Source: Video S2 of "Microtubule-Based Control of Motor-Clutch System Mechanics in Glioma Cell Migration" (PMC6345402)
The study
The authors treat human U251 glioblastoma cells, cultured on soft collagen-coated polyacrylamide gels of different stiffness, with the clinical drugs paclitaxel or vinblastine. They measure cell shape, migration, traction force and actin movement, and compare these with computer models.

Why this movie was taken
It is part of the actin measurements. Cells express eGFP-β-actin (shown in grey), which reports actin, and are filmed by widefield epifluorescence at 60×. There are three panels, one cell each, with no treatment labels. From the matching figure they are probably vehicle (DMSO), 100 nM paclitaxel and 30 nM vinblastine, left to right, on 20 kPa gels; the order and stiffness are not confirmed by the caption. Images were taken every 2 s for 2 min; the printed clock runs from 0 to 120 s. The scale bars are probably 10 µm, as in the matching figure.

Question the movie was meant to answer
How does labelled actin at the cell edge move over two minutes, and does this differ or not between the three cells?

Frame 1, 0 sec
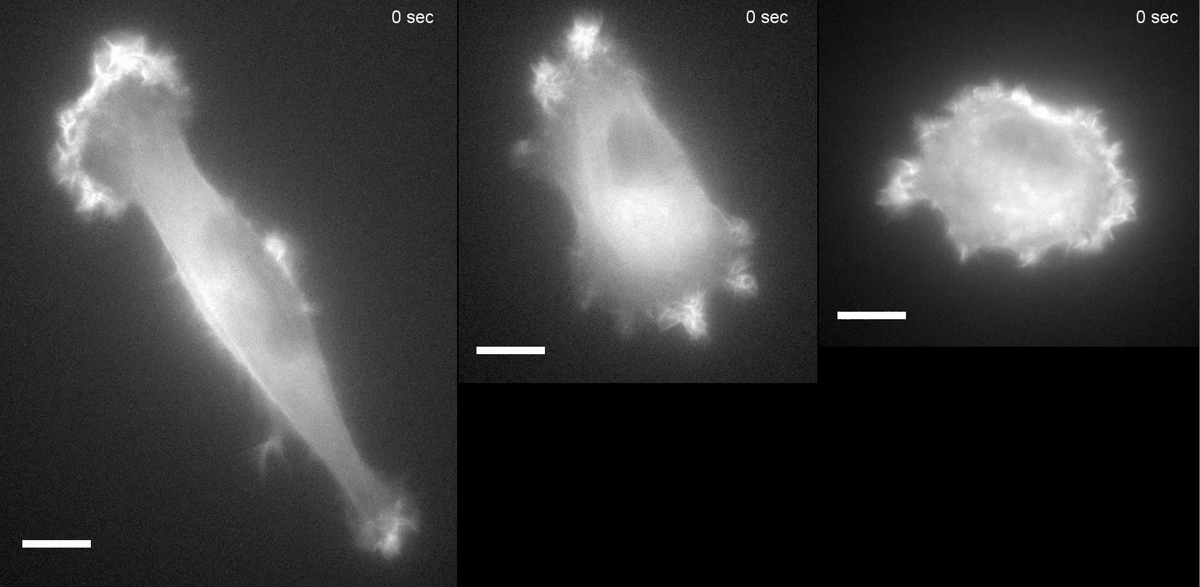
These U251 glioblastoma cells crawl by assembling actin against the membrane at their edges. In migrating cells generally, polymerization pushes the membrane outward, while membrane resistance and myosin II drive the network inward as retrograde flow. Integrin-based adhesions act as clutches that grip the collagen, slowing this flow and turning it into traction. Microtubules, unlabelled here, help to set where protrusions form, through transport and Rac/Rho signalling. Paclitaxel stabilizes them; vinblastine suppresses their dynamics and at higher doses depolymerizes them. The experiment asks whether disturbing microtubules alters actin movement at the edge.

At the start, all three cells hold eGFP-actin in ruffled or spiky edge structures, but distribute it differently. The left cell, probably the vehicle control, is strongly elongated: actin concentrates in a broad fan at one end and a small tuft at the other, with mostly smooth flanks between. The middle cell, probably paclitaxel-treated, is shorter and keeps separate actin clusters at its corners. The right cell, probably vinblastine-treated, is compact, with short spikes around most of its perimeter and no clear front. The glow over the cell bodies probably reflects thickness and unpolymerized actin in widefield. One cell per condition cannot establish a drug effect, and a single frame cannot reveal flow.

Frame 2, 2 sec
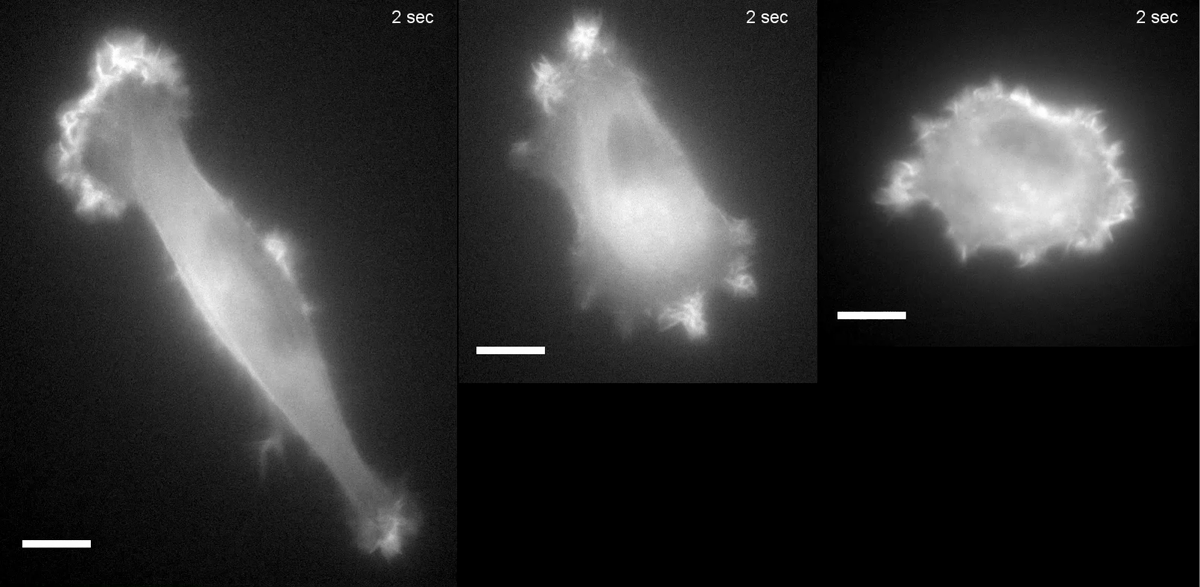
The elongated cell keeps its outline over these two seconds, but the actin inside its edge is already slipping inward. Texture in the broad fan shifts toward the cell body by about 0.1-0.15 µm, while the cell body itself does not move. This fits retrograde flow at roughly 40-80 nm/s with new subunits added at the membrane at a similar rate, which would leave the outline unchanged. The shift is close to the limit of what can be seen, so one interval is only a hint.

The small end tuft of the elongated cell, the corner clusters of the middle cell and the perimeter spikes of the compact cell all persist, and any shift in them is smaller or less certain over so short a time. The forked actin projection on the flank of the elongated cell keeps its shape, so it lasts at least this long. The left and middle panels dim, but in the elongated cell the cell body and the cell-free background lose about the same amount. The actin signal above background is therefore unchanged, and the dimming is not actin disassembly.

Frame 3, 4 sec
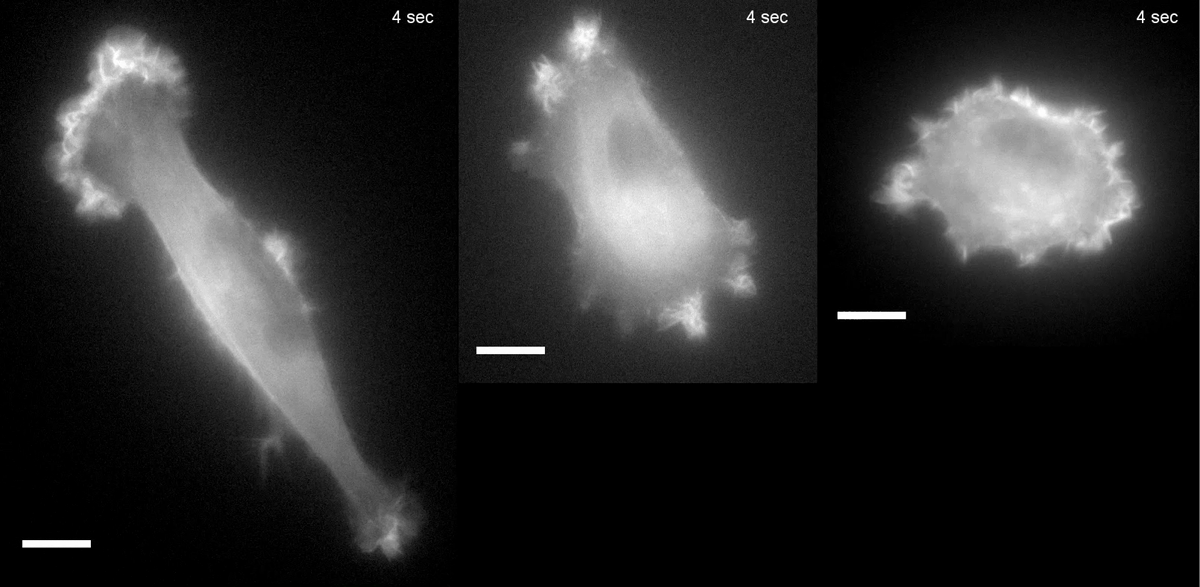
The edge structures last longer than these four seconds in all three cells, but their actin is not standing still. In the elongated cell's fan, features keep slipping toward the cell body at about 75-80 nm/s, although the outline barely changes. Assembly at the membrane therefore probably almost balances inward flow here. The bright actin cluster on this cell's flank shows no clear drift, which suggests slower flow or firmer anchorage there. The middle cell's corner clusters and the compact cell's perimeter spikes keep their places; two seconds is too short to compare their flow with the fan's.

The elongated cell's thinnest structures stand out more. The fine sideways spike on its forked flank projection, already faintly present at 2 s, is clearer, as are fine strands in the end tuft. These are probably slender actin bundles, such as filopodia or retraction fibres. The falling background also makes faint structures easier to see, so this does not show that they grew. The background around this cell darkens further with an equal loss over the body, again arguing against disassembly.

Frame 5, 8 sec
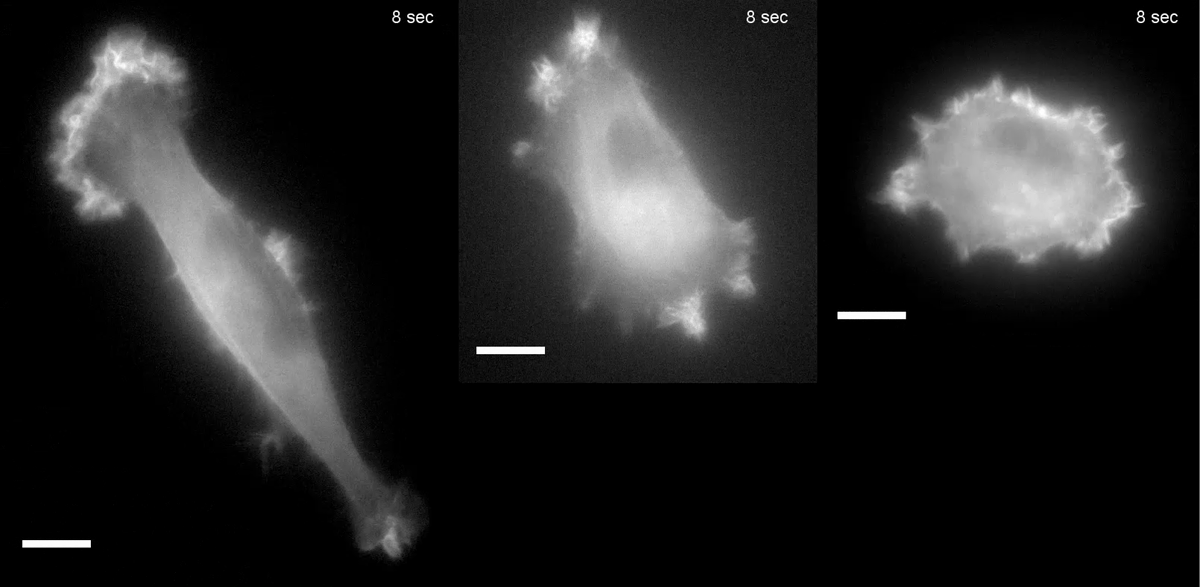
The elongated cell's broad fan is now separating its membrane edge from the actin behind it. Its outer side bulges outward by roughly half a micrometre, while the sharp, wavy actin ridge along that margin slips inward by about 0.2-0.5 µm and becomes broader and more uneven. This probably reflects ruffling, in which branched actin polymerizes under the membrane while the older network flows back. Poorly anchored folds may also lift and tilt, which would add to the apparent shift.

This cell's smooth flanks and bright flank cluster keep their position, so the change is local rather than movement of the whole cell. The fine sideways spike on its forked projection persists, but its base shifts along the flank toward the fan by roughly 0.7 µm, while the downward prong shortens. Sideways swinging of a lasting bundle explains this better than growth.

The middle cell's corner clusters keep their arrangement, although its small side cluster enlarges slightly. The compact cell's spikes change only subtly. Four seconds is still too short to compare actin flow between the cells.

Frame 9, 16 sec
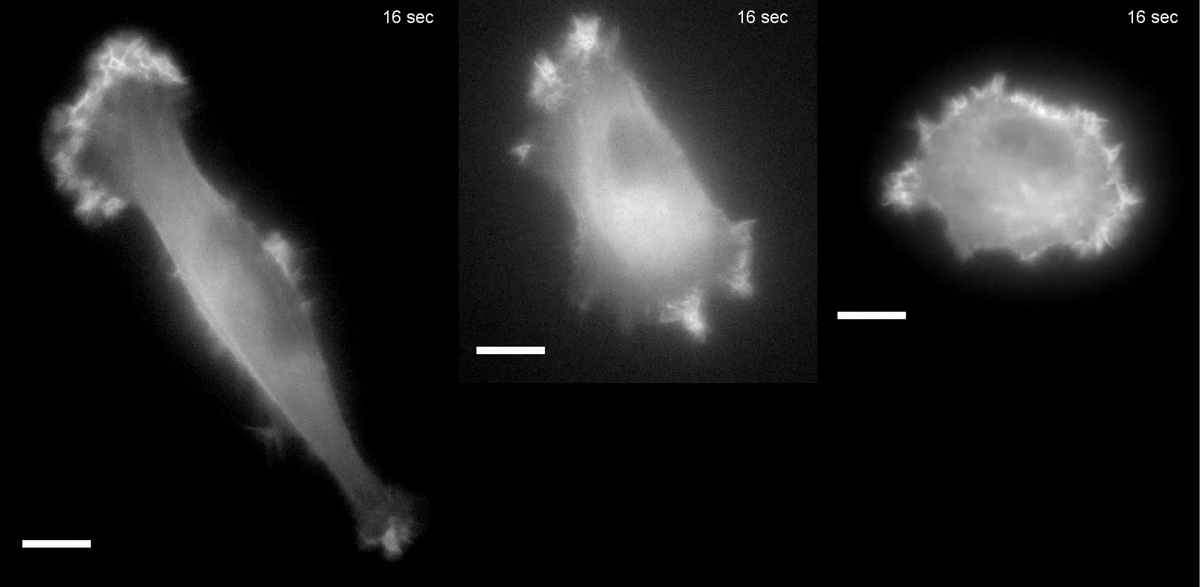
The elongated cell's fan is now pushing a thin actin sheet outward while the older ridge behind it moves inward. Over these eight seconds, a dim veil along the fan's outer side advances by roughly 0.9 µm, and the bright ridge is drawn about 0.3-0.6 µm the other way. Opposite motion of edge and ridge is what assembly at the membrane plus retrograde flow would produce, and it weakens the idea that one whole fold is simply tilting. Features at the fan tip also slip inward, at about 75 nm/s.

On the same cell's flank, the fine spike persists throughout and keeps sliding sideways toward the fan, while the prong beside it fades. It therefore behaves as one swinging bundle rather than as a spike that is lost and regrown.

The middle cell's clusters remodel: its small side cluster grows and splays into points, with its features drawn inward, and a corner spike sharpens. The compact cell's side tuft draws in slightly, while its other spikes mostly persist. Edge actin is dynamic in all three cells, but clear net advance of the margin appears mainly in the fan.

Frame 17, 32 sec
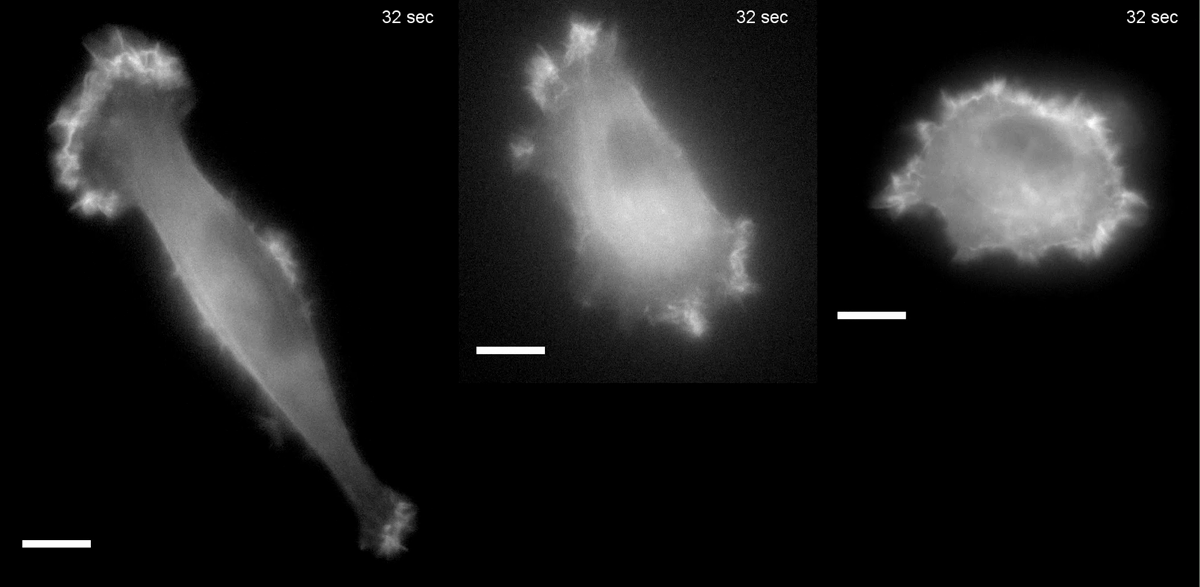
The compact cell is now extending actin from two opposite ends. Its side tuft, which had drawn in earlier, sends a tapering spike roughly 1.5-2 µm outward, mostly after 22 s, while the opposite corner lengthens by about 1 µm with a faint sheet beside it. This probably reflects polymerization in bundles and small lamellipodia that outpaces inward flow, although a fold flattening into focus could contribute. From about 28 s a faint out-of-focus haze also brightens beside this cell's upper shoulder, probably membrane rising above the gel.

In the elongated cell, protrusion has shifted. The veil along the fan's outer side withdraws, folding into a pointed spike and a sharp ridge that slides inward, while new thin sheets spread from the fan's tip and its other shoulder. Behind the tip, actin folds travel toward the cell body at about 90 nm/s, so the edge advances over a network that is flowing back. The end tuft loses its veil, and the flank projection its spike.

The middle cell's side points and corner spike blunt without clear advance, but actin in its clusters still creeps inward at about 25-35 nm/s.

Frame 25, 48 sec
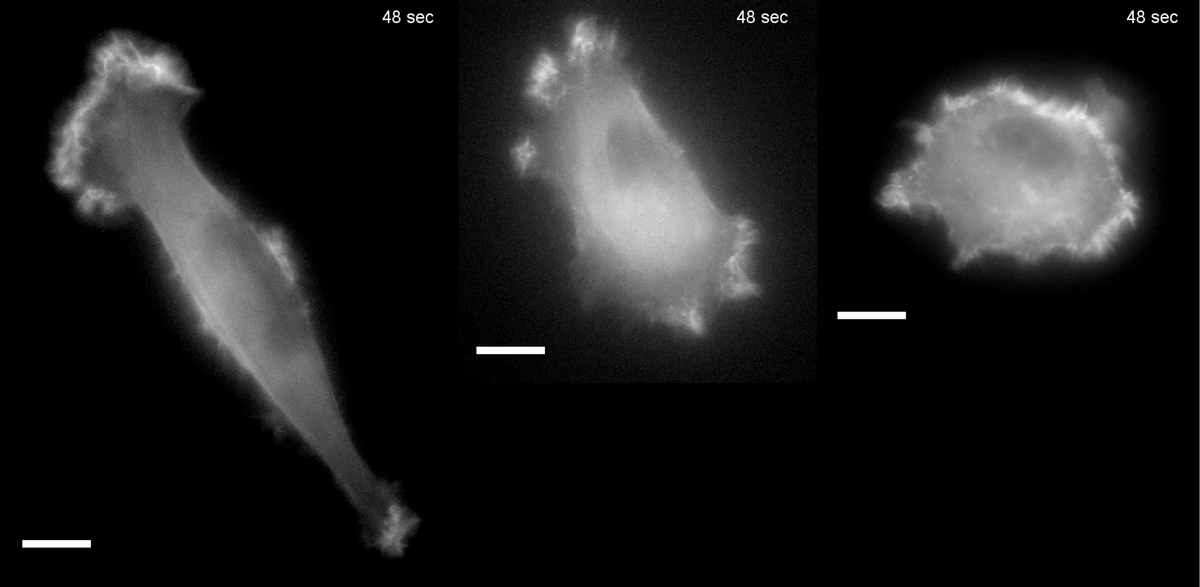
The elongated cell is gathering one of its new sheets into a bundle. The faint, rounded sheet at the fan's inner shoulder narrows from about 38 s into a pointed corner, edged by a bright actin band, with its tip about 1 µm farther out. Branched actin is probably folding or being drawn together there, perhaps under membrane tension or myosin pull; an anchored tip is possible but cannot be seen. Along the outer side, the sharp ridge slides inward by about 1 µm and softens into a broader band, as expected of retrograde flow. The small lobe at the fan's base loses its point and rounds up.

The compact cell's recent extensions do not last: after 40 s the actin of the corner spike is drawn back at about 0.15-0.2 µm/s, and the opposite tuft blunts into a dense cluster. The haze beside its upper shoulder keeps brightening, and by 46-48 s a rounded bulge stands out from it, perhaps a ruffle or bleb above the focal plane.

The middle cell sprouts again: its side cluster enlarges and becomes star-like, and one corner sends points about 1 µm outward. All three cells thus combine brief protrusion with inward-moving actin.

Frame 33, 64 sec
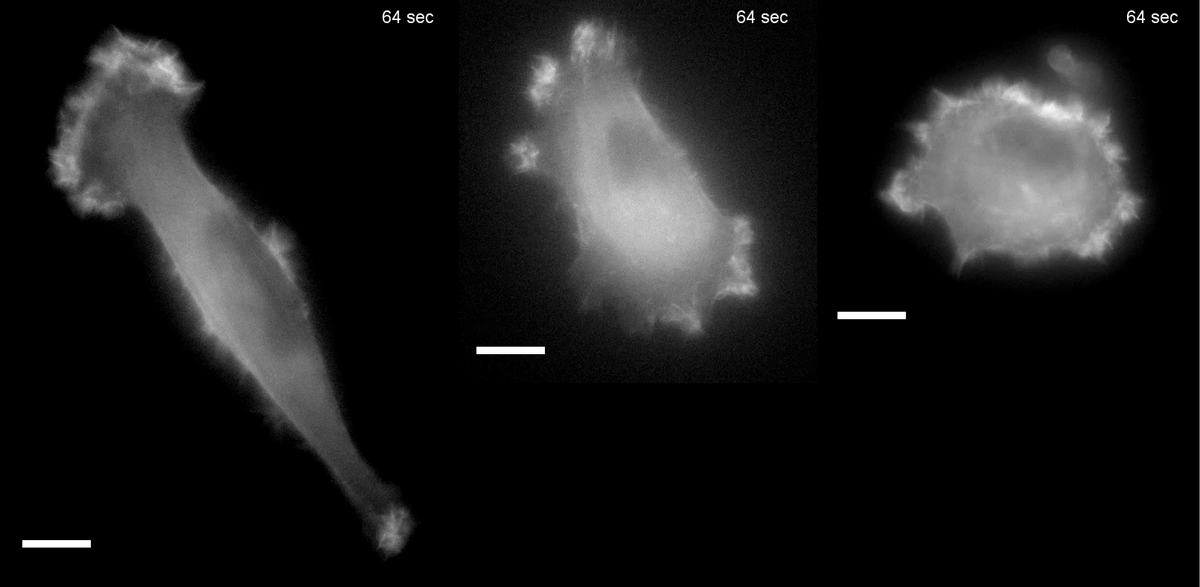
The compact cell is now pushing out a smooth, rounded lobe from its upper shoulder. The hazy bulge becomes a finger, still joined to the shoulder by a blurred base, whose tip shifts about 5-7 µm outward and sideways in 16 s. At roughly 0.4 µm/s this is fast for actin polymerization alone. The smooth outline and dim eGFP-actin favour a bleb-like protrusion, in which cytoplasmic pressure lifts weakly attached membrane. It lies out of focus, so swinging of an upper-surface fold could account for much of the displacement. In endothelial cells, microtubule-depolymerizing drugs induce blebbing through Rho and ROCK (PMC7339229), but one cell with an unconfirmed treatment cannot show that here. Meanwhile, the corner spike that had shortened regrows by about 1 µm, and a thin spike at a lower corner lengthens.

The elongated cell spreads the small lobe at its fan's base into a broader ruffle, while a dim veil reappears outside the outer ridge; actin behind it keeps flowing inward at about 50 nm/s. Its end tuft compacts. The middle cell's side cluster keeps expanding, from about 10 to 13 µm², and splits into distinct arms, while a lower corner cluster spreads along the edge.

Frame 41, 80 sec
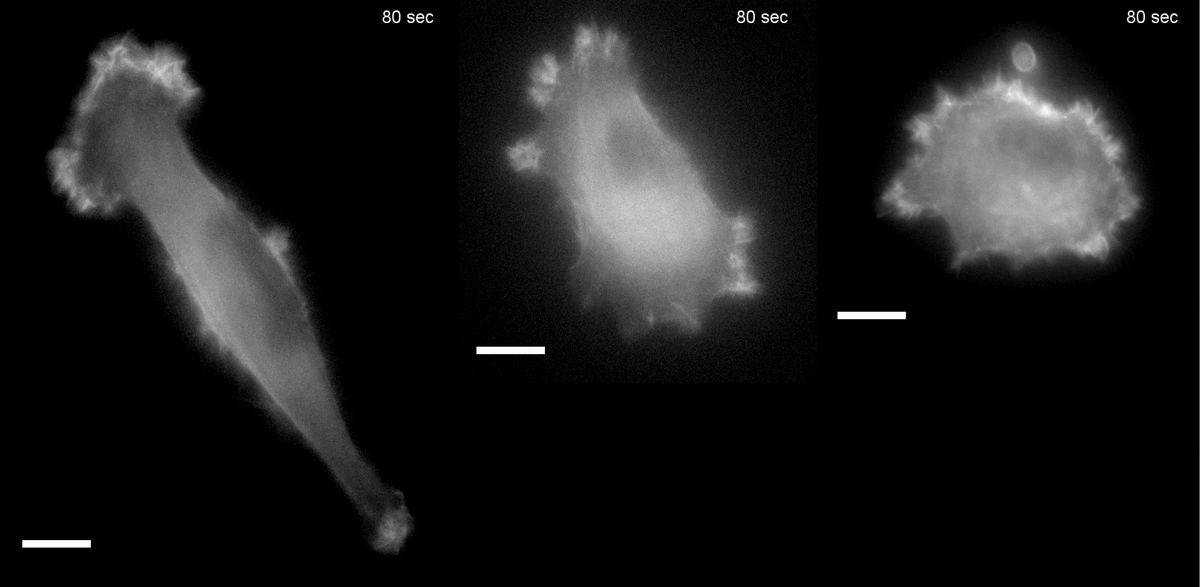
The compact cell's lobe has resolved into a rounded body, roughly 4 µm across, with a distinct eGFP-actin rim. This fits a bleb whose membrane has acquired an actin cortex, although sharper focus contributes. It moves about 5 µm sideways with almost no outward gain, and its hazy neck fades, so it may be swinging on an unseen stalk or have pinched off. The earlier 0.4 µm/s should therefore not be read as a growth rate. Debris is unlikely, because the body emerged joined to the cell's hazy shoulder. The side tuft splays into fine spikes, probably actin bundles.

The elongated cell pulls in its fan's outer margin by about 1 µm, and the ridge there thins while actin persists at the tip and base lobe. Actin along this margin and at the tip is moving inward at roughly 60-100 nm/s, so inward flow probably outpaces assembly where the margin thins. A thin, loop-like fold appears beside its end tuft near 78 s.

The middle cell divides one lower corner cluster into separate tufts, with one tip pointing outward. The neighbouring cluster loses more than half its signal, while the side cluster keeps brightening, so actin is being redistributed locally.

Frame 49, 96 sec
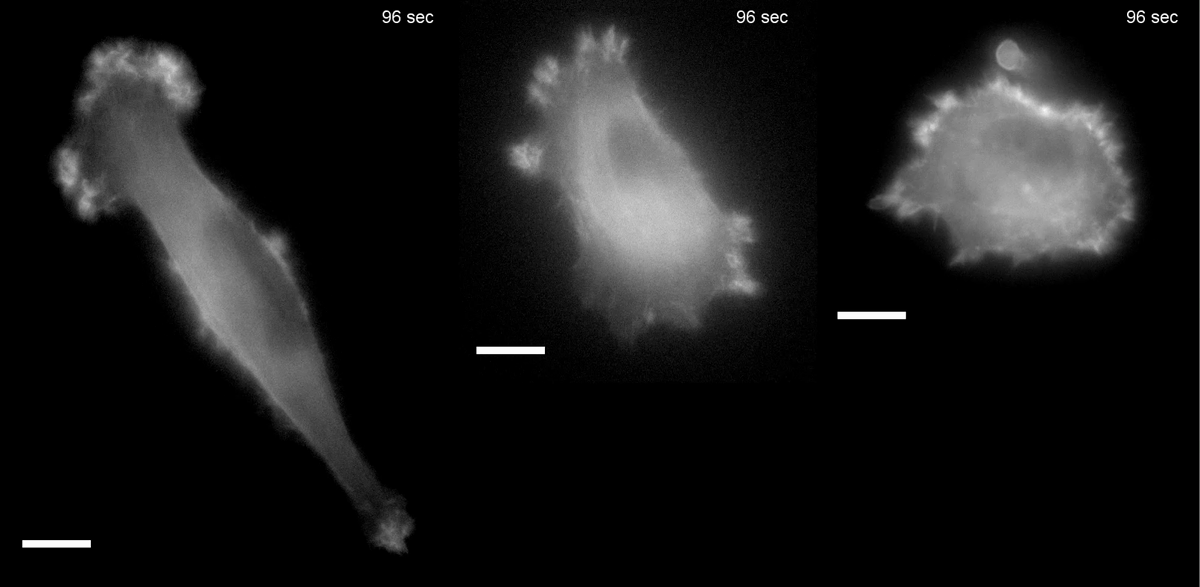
The elongated cell is splitting its fan into two separate actin zones. The ridge along the outer margin fades and that stretch draws in by roughly half a micrometre, while actin stays dense in a rounded crown at the tip and in the base lobe. What remains of the ridge is still moving inward, at about 50 nm/s. Assembly therefore probably persists at the two dense sites but no longer replaces the actin that flows in and disassembles between them; slight defocus may exaggerate the softening.

The compact cell's side tuft gathers its splayed spikes into a tapered projection with a smooth, rounded tip, about 1 µm farther out. A small membrane sheet probably spans or folds around the bundles. Its rounded body slows, shifting only about 2-3 µm; a small nub shows beside it from about 88 s, and haze spreads there by 94-96 s. This favours a stalk still attached out of focus over pinching off, without settling it.

The middle cell again remodels in place: its top cluster separates into fine spikes and its side cluster becomes denser, while the fading lower cluster almost disappears. Local turnover continues in all three cells, and one cell per panel still allows no drug effect to be assigned.

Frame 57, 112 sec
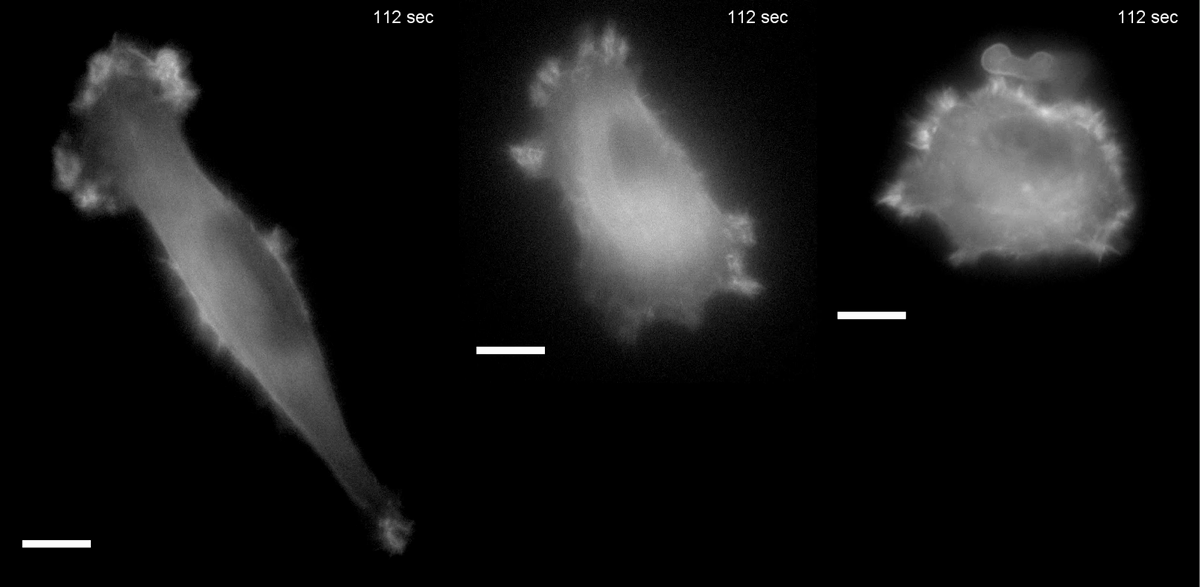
The compact cell's rounded body now looks like part of a longer membrane protrusion rather than a detached vesicle. From about 102 s the haze beside it resolves into an arm, and by 112 s a second rounded lobe, also rimmed by eGFP-actin, lies about 6-7 µm away across a narrow waist. Beyond it, a blurred wedge continues toward the upper shoulder from which the first bulge arose. A join to the cell is therefore likely, although it is too far out of focus to resolve. Pressure-driven swelling under a cortex could make linked lobes, but the arm may simply be tilting into focus. Lower down, the side tuft loses its smooth tip and draws in by about 1.5 µm to dense spikes, so that extension was transient, while fine bundles sharpen at the opposite lower corner.

The elongated cell divides its crown: actin remains dense in two shoulder clusters, while the margin between them thins and bears a small spike. Its base zone, in contrast, extends new actin about 1 µm into the stretch of margin that had emptied. Assembly is thus locally unequal over a network that still moves inward.

The middle cell narrows its side cluster into an outward wedge, with little change elsewhere.

